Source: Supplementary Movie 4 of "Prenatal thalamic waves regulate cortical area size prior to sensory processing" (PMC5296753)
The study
The authors image spontaneous calcium activity in acute brain slices from mouse embryos, alter it in some animals, and test whether it matters for the development of sensory areas of the cortex.

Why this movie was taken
It is part of the basic description of spontaneous activity in unmanipulated tissue. It shows an acute slice from an E16.5 Gbx2CreER/+;R26GCaMP6-EGFP/+ embryo. The calcium indicator GCaMP6f (brighter when calcium rises) is expressed specifically in sensory thalamic neurons, including their axons projecting towards the cortex; no dye was loaded. Single grey-scale wide-field fluorescence panel, 250 ms between frames, about 11 s of real time. Printed labels: VPM (somatosensory thalamic nucleus), dLGN (visual thalamic nucleus, dashed outline), vTel (one arrowhead; not spelled out in the paper, probably ventral telencephalon) and Ctx (cortex, two arrowheads). No clock or scale bar is printed.

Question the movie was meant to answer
Where in the slice does the calcium signal change, if anywhere, and how does it change over time?

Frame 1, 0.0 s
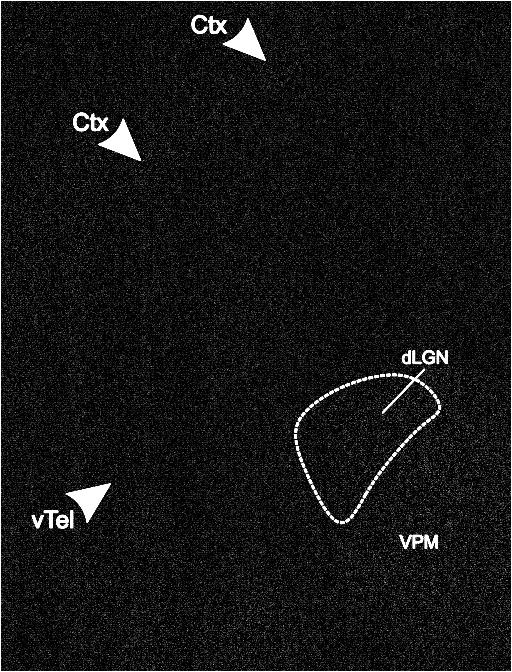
The sensory thalamus is at rest in this slice: its neurons are holding cytosolic calcium low, and no labelled region shows activity. The thalamus, including both the VPM and the dLGN, is only slightly brighter and grainier than its surroundings, an effect that ends at the dLGN's outer margin and probably marks leftover resting GCaMP6f fluorescence. Resting indicator should normally outline nuclei and tracts more clearly, so baseline was probably subtracted or the contrast set to show changes; a dark area here need not lack indicator.

The circuit has two ends. Neurons of the VPM, the future touch relay, and of the neighbouring dLGN, the future visual relay, send axons through the ventral telencephalon to the cortex. In mice at E16.5, dye placed in parietal or occipital cortex already traces back to the ventrobasal complex, which contains the VPM, or to the dLGN (PMC2672616), before mature sensory input drives the thalamus. Because only thalamic neurons express the indicator, a signal at the vTel or Ctx arrowheads would most simply report calcium in their axons, not in cortical cells.

Immature neurons often depolarise spontaneously, and calcium then enters through voltage-gated channels; coupling through gap junctions or synapses can recruit neighbours. The recording therefore asks whether thalamic cells fire alone or together, whether activity crosses between nuclei, and whether it invades the axons toward cortex.

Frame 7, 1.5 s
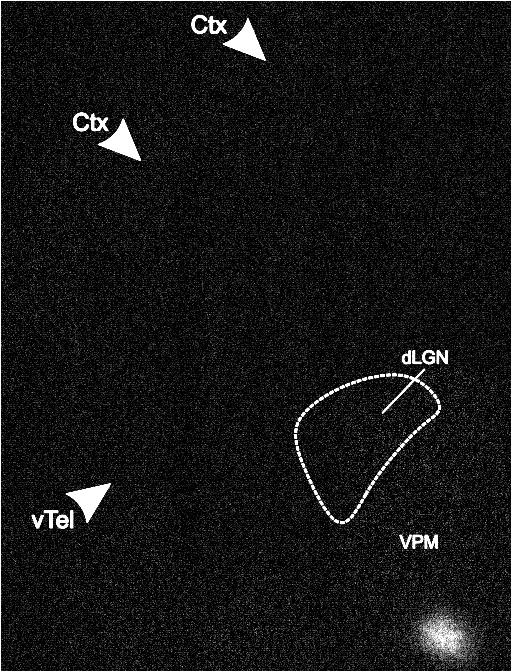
A group of sensory thalamic neurons has begun to fire spontaneously, deep to the VPM label on the side away from the dLGN. Their GCaMP6f signal is first clear at 1.0 s, then brightens and broadens over the next half second, while the dLGN and the vTel and cortical arrowheads stay at background. Whether the focus lies in the VPM or in an unlabelled neighbour cannot be told here.

The patch reaches roughly a third of the dLGN's length, far too large for one cell body even allowing for scattered light, so many neighbours are probably raising calcium together. A few cells probably depolarised first and recruited others through gap junctions or synapses, with calcium entering through voltage-gated channels. Some of the apparent spread may only be dim flanks rising above noise as the centre brightens; a front advancing into tissue still dark now would show true propagation. Axonal calcium may also be too weak to detect yet.

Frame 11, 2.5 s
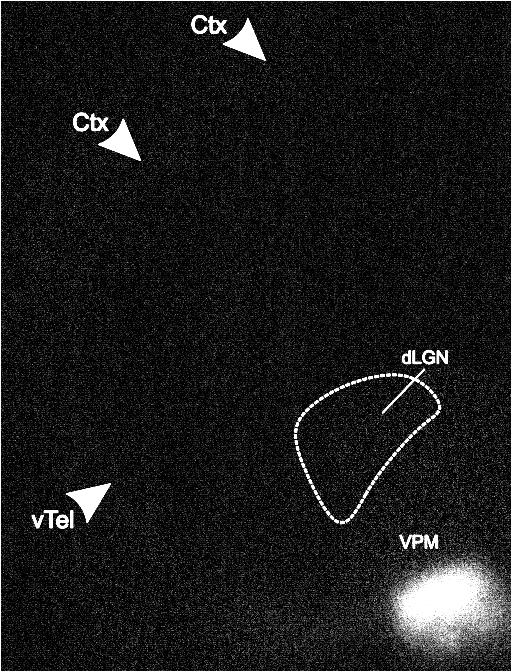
The activity is now travelling as a wave through sensory thalamic neurons, because the calcium rise advances in one direction instead of only growing brighter in place. Its front moves from the starting focus toward the VPM label, into tissue that was dark a second ago, covering about a third of the dLGN's length. The brightest zone moves with it, while the cells where it began are now dimmer than those ahead. This weakens the earlier idea that the spread was just dim flanks rising above noise, although the core now saturates the display, so its amplitude cannot be read.

Cells are joining over hundreds of milliseconds, far slower than a spike runs along an axon. That suits stepwise recruitment of neighbours, probably through gap junctions or synapses, or perhaps through released potassium or transmitter.

The dLGN has not joined, and the vTel and cortical arrowheads remain at background. A barely raised haze beside the patch, on its telencephalic side, could be outgoing axons or scattered light.

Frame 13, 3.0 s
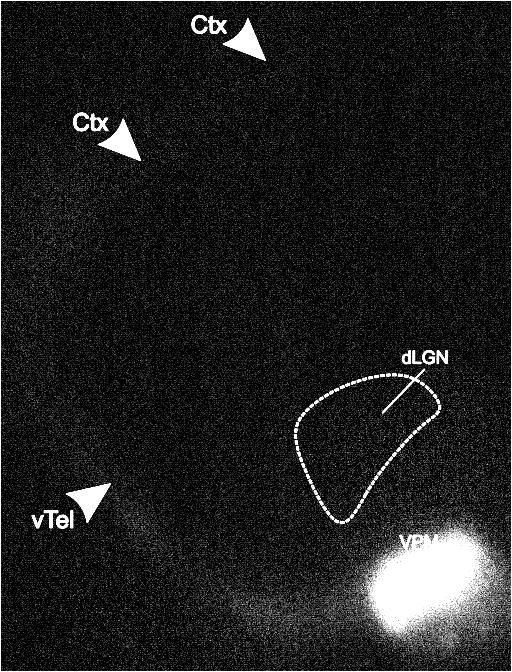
The firing thalamic neurons are now sending their activity out along their axons. A faint calcium signal leaves the active patch, curves below the dLGN to the vTel arrowhead, and continues more weakly toward the cortex, with a diffuse lift just short of the lower Ctx arrowhead. It is already barely present at 2.8 s both beside vTel and just short of that arrowhead, and clear by 3.0 s. Its separate, curved course argues against scattered light, and so favours axons as the source of the earlier haze.

Beyond the stretch nearest the thalamus, the signal emerges near vTel and near cortex within the same quarter second, with no detectable delay toward the far end, while the wave among the cell bodies creeps only a fraction of its own width. That contrast fits action potentials carried down axons, opening calcium channels along them. Axonal calcium probably became detectable only once enough neurons had joined.

Meanwhile the wave has enlarged and reached the VPM label, recruiting more cells. The neighbouring dLGN remains silent, so activity has not crossed between the nuclei.

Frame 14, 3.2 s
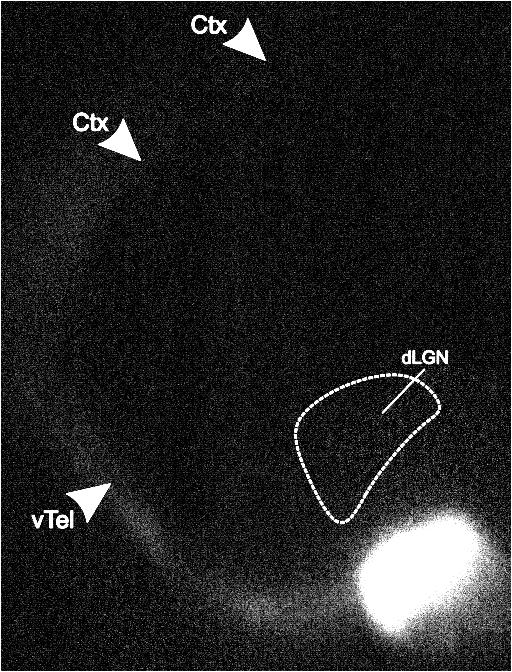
The VPM axons are now carrying a stronger signal, while the wave keeps recruiting cell bodies. Axonal calcium rises along the whole visible path, from the nucleus through the vTel arrowhead to a broad glow beside the lower Ctx arrowhead, with a first faint trace just past it. It brightens in place with no visible front, as expected if spikes cross the path faster than one frame. GCaMP6f should report a single synchronous volley within roughly a tenth of a second, so this continued climb suggests repeated spikes adding calcium, newly recruited axons, or both. The glow probably widens toward cortex because the axons fan out there; the upper Ctx arrowhead stays at background.

The active patch now covers the VPM label, advancing toward the dLGN and the telencephalon while its deep edge barely moves, so recruitment remains directional. Only a halo, probably scattered light, approaches the dLGN tip. The outlined nucleus is still silent, but the front remains short of its border along most of that flank, so this says nothing yet about whether VPM and dLGN cells are coupled.

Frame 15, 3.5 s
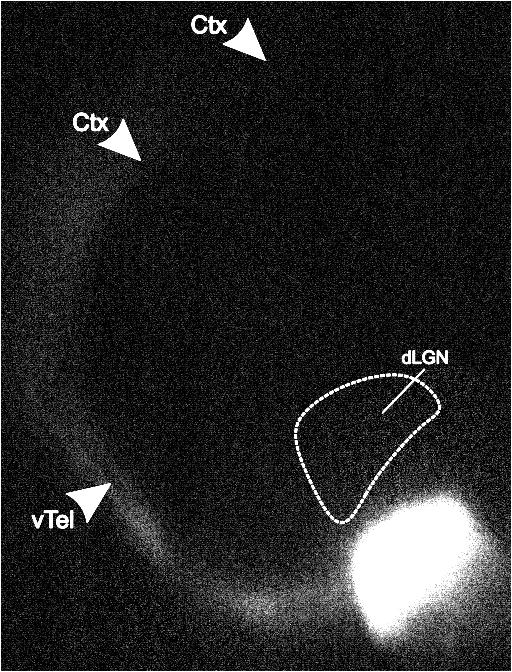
The VPM wave is still recruiting thalamic neurons, and their axons now carry the activity well into the cortical wall. Axonal calcium has climbed again along the whole route, and the far end now shows as a curved band that passes the lower Ctx arrowhead and fades beyond it, short of the upper one. The path brightened in place, so these distal axons probably crossed the detection threshold rather than being reached by a slow front. Another quarter second of rise favours continued firing or added axons over one volley. The brighter stretches near the thalamus and vTel probably mark tightly bundled or better-focused axons. Whether cortical cells respond cannot be seen, because they lack the indicator.

Among the cell bodies, the front gained roughly an eighth of the dLGN's length toward the dLGN and telencephalon, while the deep edge held or drew back slightly, perhaps as the earliest cells begin recovering. The haze at the dLGN border fades smoothly inward, as scattered light would, so that nucleus still appears uninvolved.

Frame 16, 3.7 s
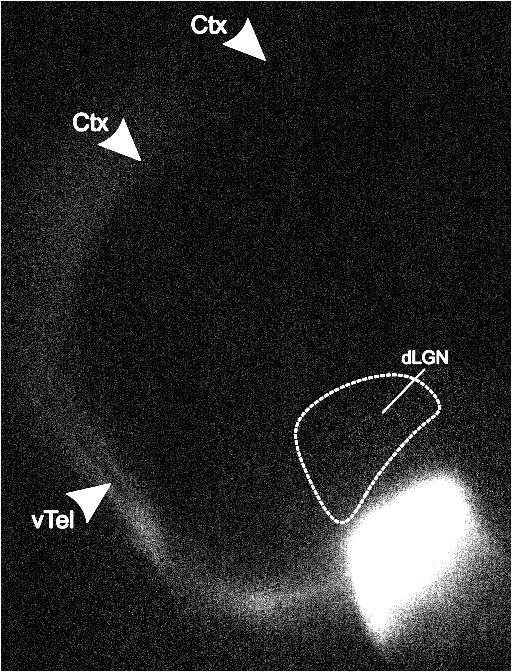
The VPM wave has run up to the edge of the dLGN without clearly entering it. The front on that side gained roughly an eighth of the dLGN's length in a quarter second and now lies almost against the nucleus's tip. The deep flank, where firing began, held or drew in slightly, so the active population is shifting as well as growing: new neurons join ahead while earlier ones probably start clearing calcium. Inside the outline there is only a faint haze graded from the border, best explained by scattered light. The next few frames will test that border: a real crossing should give a distinct rise that outgrows the haze.

The axons are beginning to behave differently along their length. Calcium is still climbing from the thalamus to vTel, by more than a tenth beside the thalamus and roughly a quarter around vTel, while the stretch just short of the lower Ctx arrowhead has levelled off. The faint signal beyond that arrowhead is not falling. Newly recruited axons may still be adding signal to the shared bundle while the axons ending near the lower arrowhead reach their peak, although different clearance along an axon could do the same.

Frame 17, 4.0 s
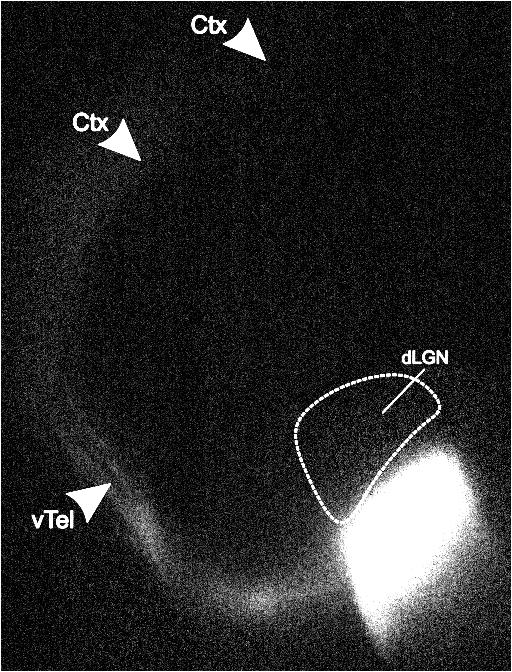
The VPM wave is now pressed against the dLGN border and still has not clearly crossed it. Its front gained roughly another eighth of the dLGN's length, and the active edge now lies along the lower flank of the outline, with a narrow gap left further up. Inside the nucleus there is still only haze that fades away from the border. The front has only just arrived and the drawn border's accuracy is limited, so the silence of dLGN cells does not yet show that they are poorly coupled to the VPM.

The deep flank is drawing back more clearly and becoming softer, so the earliest-firing neurons are probably clearing calcium while new ones join ahead. This makes the activity a moving band.

Axonal calcium holds near the thalamus and vTel but is now falling in the stretch just short of the lower Ctx arrowhead, by roughly a fifth in this quarter second. The axons serving that part of the cortical wall probably belong largely to VPM cells that fired early and are recovering. Signal past the arrowhead has not dropped in the same way.

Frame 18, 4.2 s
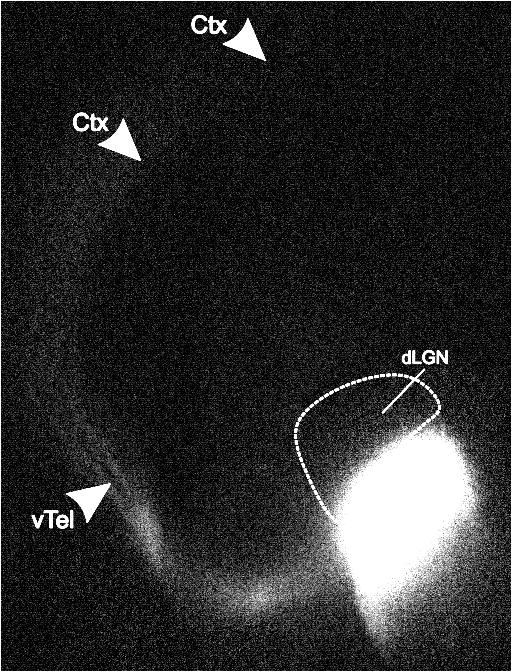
The wave has now entered the dLGN, so visual and somatosensory thalamic neurons are sharing one event. The calcium rise covers the dLGN's tip and most of its flank facing the VPM, with a steep edge well inside the outline. A graded halo would not do this, though blur and the drawn border limit how precisely the crossing can be placed.

The front gained about a sixth of the dLGN's length in a quarter second, at least its previous pace. With no pause at the border, dLGN cells are probably recruited by the same neighbour-to-neighbour mechanism. The deep flank also retreats, by roughly half as much or a little more, so earlier-firing VPM cells are clearing calcium while the active band still widens.

Axonal calcium stays high between the thalamus and vTel, but it keeps falling just short of the lower Ctx arrowhead. A faint band persists past that arrowhead, reaching part of the way toward the upper one. Whether dLGN axons contribute yet cannot be separated.

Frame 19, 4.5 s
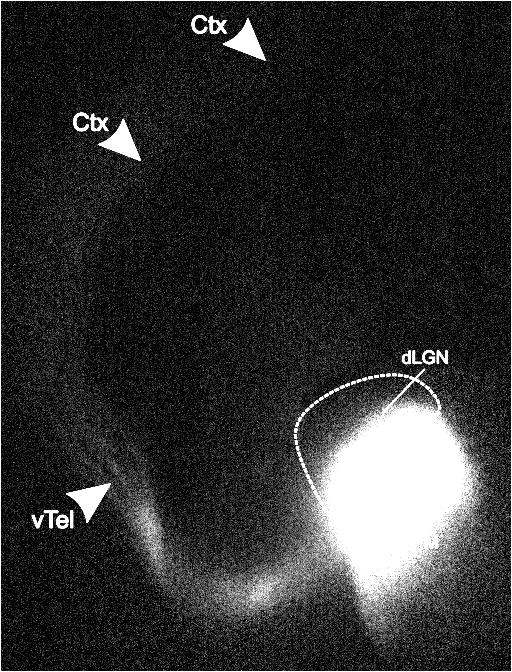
The wave is travelling on through the dLGN, where a little over half of the outlined nucleus now shows raised calcium. The front gained about a fifth of the dLGN's length in a quarter second through the middle of the nucleus and stays steep, so visual thalamic neurons are being recruited in sequence, slightly faster than VPM cells were. On the flank farthest from the telencephalon it advances more slowly. The far side of the nucleus holds only graded haze. The deep flank has pulled back again, leaving a dim tail in the VPM, so calcium is falling in cells that joined early. This clearance behind the front supports a moving band of activity.

The axonal pattern is shifting too. The bundle has brightened near the thalamus and just before the vTel arrowhead, and at the arrowhead its bright part has moved toward the inner edge, while the stretch leading to the lower Ctx arrowhead has weakened by about another quarter. Newly active axons, perhaps from the dLGN, may be joining as early VPM axons recover. In mouse, thalamic axons do travel in topographic order (PMC3297629), but overlap and noise leave their source open here.

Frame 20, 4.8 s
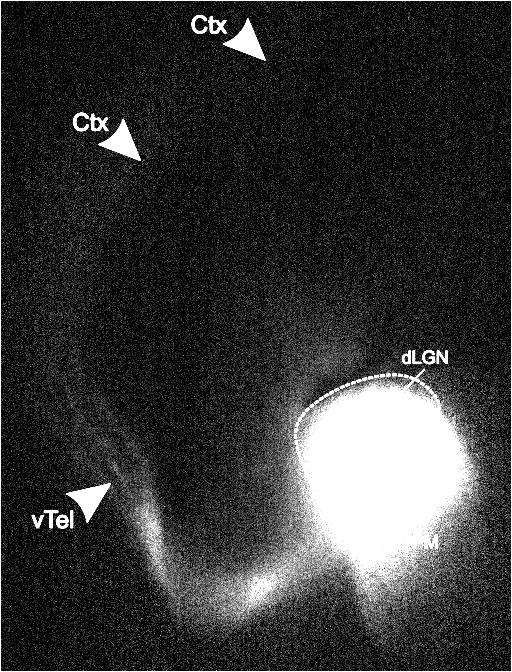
The wave has now recruited nearly the whole dLGN, with raised calcium filling the outline except for a thin rim along its outer margin. The front gained about a fifth of the nucleus's length in a quarter second, about as fast as just before, so visual thalamic neurons are passing activity on as readily as VPM cells did. The VPM flank keeps drawing back at roughly half that rate, and its trailing tail is dimmer, consistent with continued calcium clearance there.

The axons have brightened again from the thalamus to the vTel arrowhead, where at least two strands are now visible and the gain lies on the inner side. This rise as dLGN cells join, while the VPM loses activity, strengthens the case that dLGN axons are contributing, but VPM axons still firing could also explain it. Beyond vTel the strands fade and the stretch leading to the lower Ctx arrowhead is weaker again, whereas the faint band between the two Ctx arrowheads has held. Axons still active may therefore be those heading for the farther part of the cortical wall.

A faint haze outside the dLGN, off the axon path, is probably scattered light.

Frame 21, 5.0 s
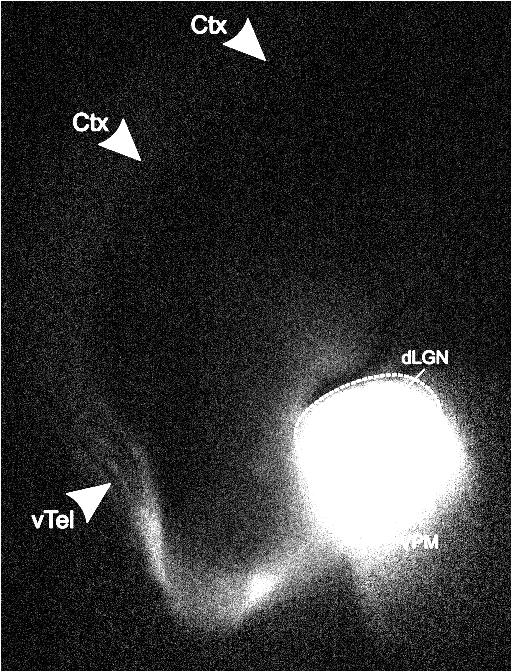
The wave has reached the outer margin of the dLGN, so visual thalamic neurons across essentially the whole nucleus have now been recruited. The last gain is greatest at the corner facing the telencephalon, and the active edge now follows the dashed outline closely. The slightly grainy resting signal of the thalamus also ended at this margin, so the wave has probably run out of thalamic cells here. The haze across a narrow dark gap then most simply shows unlabelled neighbouring tissue scattering dLGN light. On the side away from the telencephalon the limit is different: the active edge stays put within tissue whose resting signal looked the same as that of the active region. Cells there may be poorly coupled or belong to another nucleus, so lack of labelled cells need not be the only thing that stops the wave.

The VPM label is emerging again as calcium falls behind the wave, so most of the remaining activity now lies toward the dLGN.

The axons are at about their brightest near the thalamus, and an inner strand is clearer beside vTel, while the path toward cortex remains faint. This inward shift again suits a changing set of axons, possibly including dLGN axons, though their origin is unresolved.

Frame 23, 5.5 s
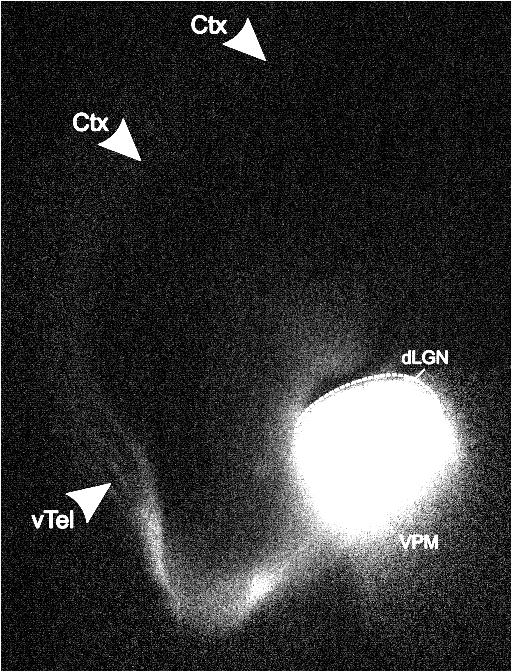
The wave has stopped advancing, and the event is changing from recruitment to recovery, led by VPM neurons. Over this half second the active edge stays on the dLGN's outer margin, moving outward only marginally at its telencephalic corner. The VPM side draws back, leaving its label clear and the tail beyond it dimmer. VPM cells recruited first are thus still recovering first, probably as firing ends and calcium is pumped or exchanged out. The trailing edge moves more slowly than the front did, as expected if calcium clears gradually from each cell, although display saturation could hide an early decline within the dLGN.

The haze beyond the dLGN persists without forming a new front, which further supports containment of the wave.

The axons have passed their peak: calcium falls by roughly a sixth between the thalamus and vTel and somewhat more at vTel, and only faint signal continues toward cortex. The inner strand is still traceable a little beyond vTel. Thalamic output is therefore probably starting to wane while the dLGN still looks fully active, although slow axonal clearance makes the exact end of firing uncertain. The axonal signal that remains during VPM recovery suits a dLGN contribution, though continued VPM firing could also supply it.

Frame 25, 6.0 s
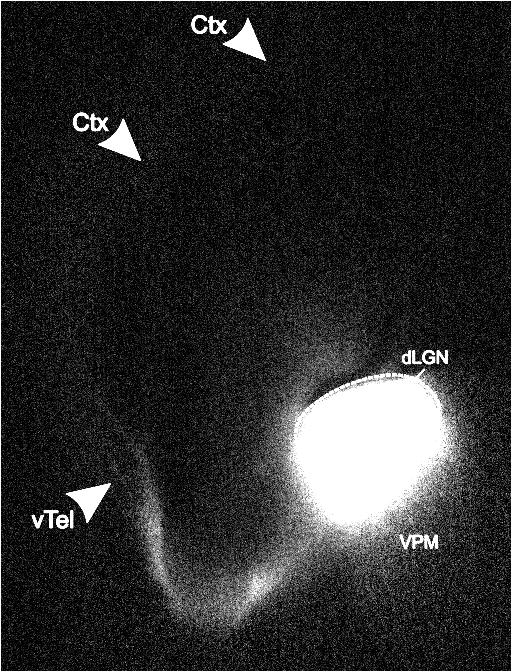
Axonal recovery is now plain, so thalamic output is probably winding down. Over this half second axonal calcium drops by about a quarter to a third near the thalamus and by roughly half at vTel, and the strands beyond vTel nearly vanish toward cortex. The fall, faster than over the previous half second, has no visible trailing front, as expected if spiking wanes and each stretch of axon clears its own calcium. The far stretch may disappear first simply because it was already closest to the noise.

The VPM flank draws in again and the dim tail beyond its label has almost gone, while the dLGN stays filled to its outer margin. Neurons are thus still recovering in roughly the order they were recruited. The dLGN core remains saturated, but the haze outside it is dimming too. If that haze is scattered light, calcium in the dLGN has probably passed its peak, although this is indirect. No new focus or front has appeared.

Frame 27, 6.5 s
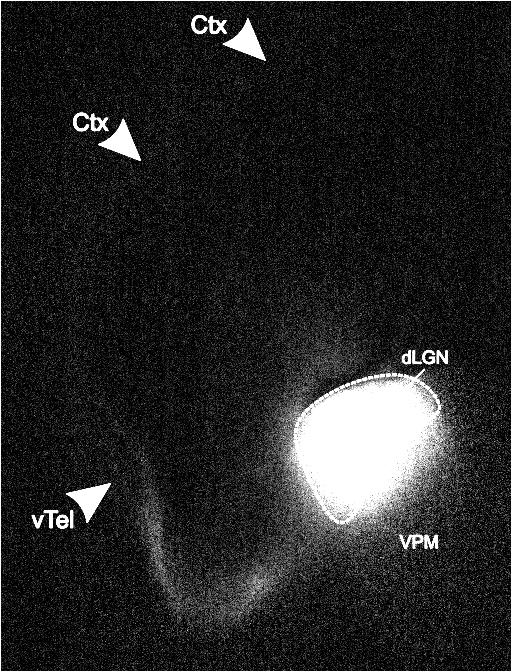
Calcium is now falling in the dLGN too, so recovery has reached the nucleus that joined last. Its dashed outline re-emerges around the tip and at the corner farthest from the telencephalon, and the saturated area pulls slightly inside the outer margin. This directly supports the earlier inference from the fading haze that the dLGN was past its peak.

The active area is now shrinking from several sides, including the late-recruited outer margin, so recovery no longer simply follows recruitment order as the last note suggested. Firing has probably waned across the nucleus, with pumps and exchangers lowering calcium in many cells together. Margins may leave saturation first because their signal was weaker, while saturation still hides any decline in the centre. Some residual signal still straddles the VPM-facing border.

Thalamic axons dim further along the whole route, leaving only a faint path to vTel and nothing clear toward cortex. Output is therefore probably ending with the somatic discharge, although axonal calcium clearance lags spiking.

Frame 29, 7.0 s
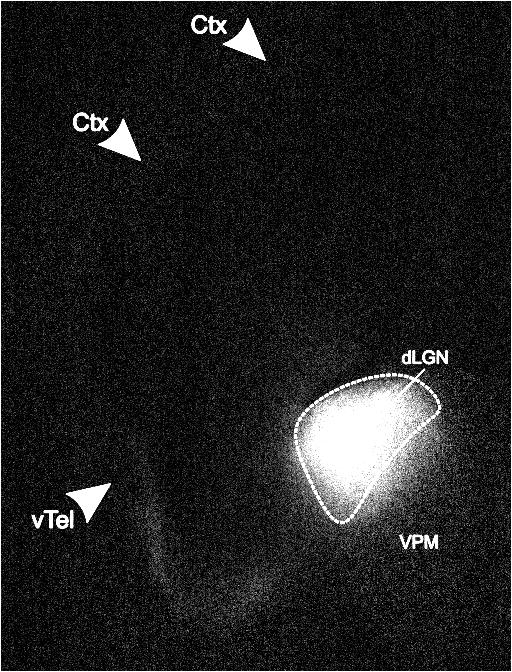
Calcium is now falling across much of the dLGN, and most visual thalamic neurons are probably no longer firing enough to sustain it. Over this half second the saturated area shrinks to a core inside the outline. Its soft, widening margins, with no sharp trailing edge, suit many cells clearing calcium in parallel through pumps and exchangers.

Recovery is still uneven, but not in the order in which the cells joined. The tip, where the wave entered early, and the outer margin, which joined last, have both dropped well below saturation, along with the corner farthest from the telencephalon. The middle of the flank facing the VPM, also recruited early, stays bright with the core and the telencephalic side. A stronger peak, denser indicator or thicker active tissue in the middle of the nucleus would explain this better than recruitment order, because the edges would then leave saturation first.

The haze outside the nucleus fades with it, as scattered light should. Axonal calcium is barely above noise up to vTel and undetectable toward cortex, so any remaining output is weak. The VPM has not restarted.

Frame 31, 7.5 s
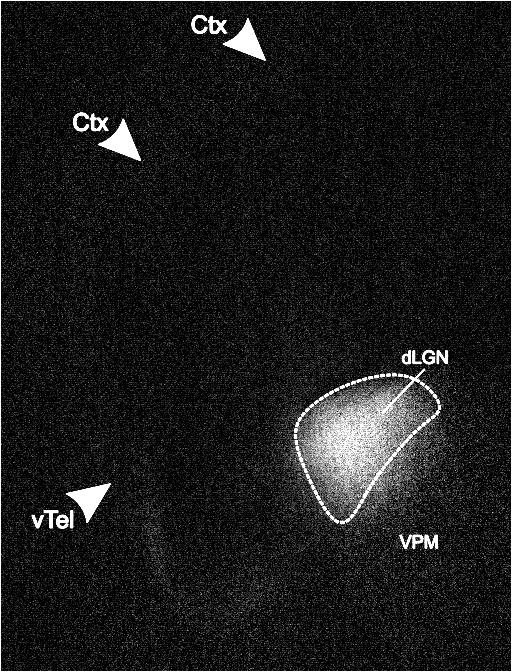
Calcium is now visibly falling in the core of the dLGN, the part that display saturation had kept unreadable, so the whole nucleus is in recovery. Over this half second the core drops out of saturation, leaving a smooth mound of signal that dims in place without a travelling edge. This fits visual thalamic neurons ending their discharge and clearing calcium in parallel. In mouse visual cortex GCaMP6f fluorescence itself takes about 0.14 to 0.35 s to fall by half (PMC4177405), so calcium is probably lower than the signal suggests.

The remaining peak sits near the middle of the dLGN, only slightly toward the telencephalon. The tip, recruited early, and the outer margin, recruited last, are both dimmer, so the order of joining does not explain the pattern; denser labelled cells, a stronger discharge or summed out-of-focus light in the middle of the nucleus probably do.

Weak signal still spills over the VPM-facing border, from scattered light or lingering VPM activity. The axons retain only a trace below vTel.

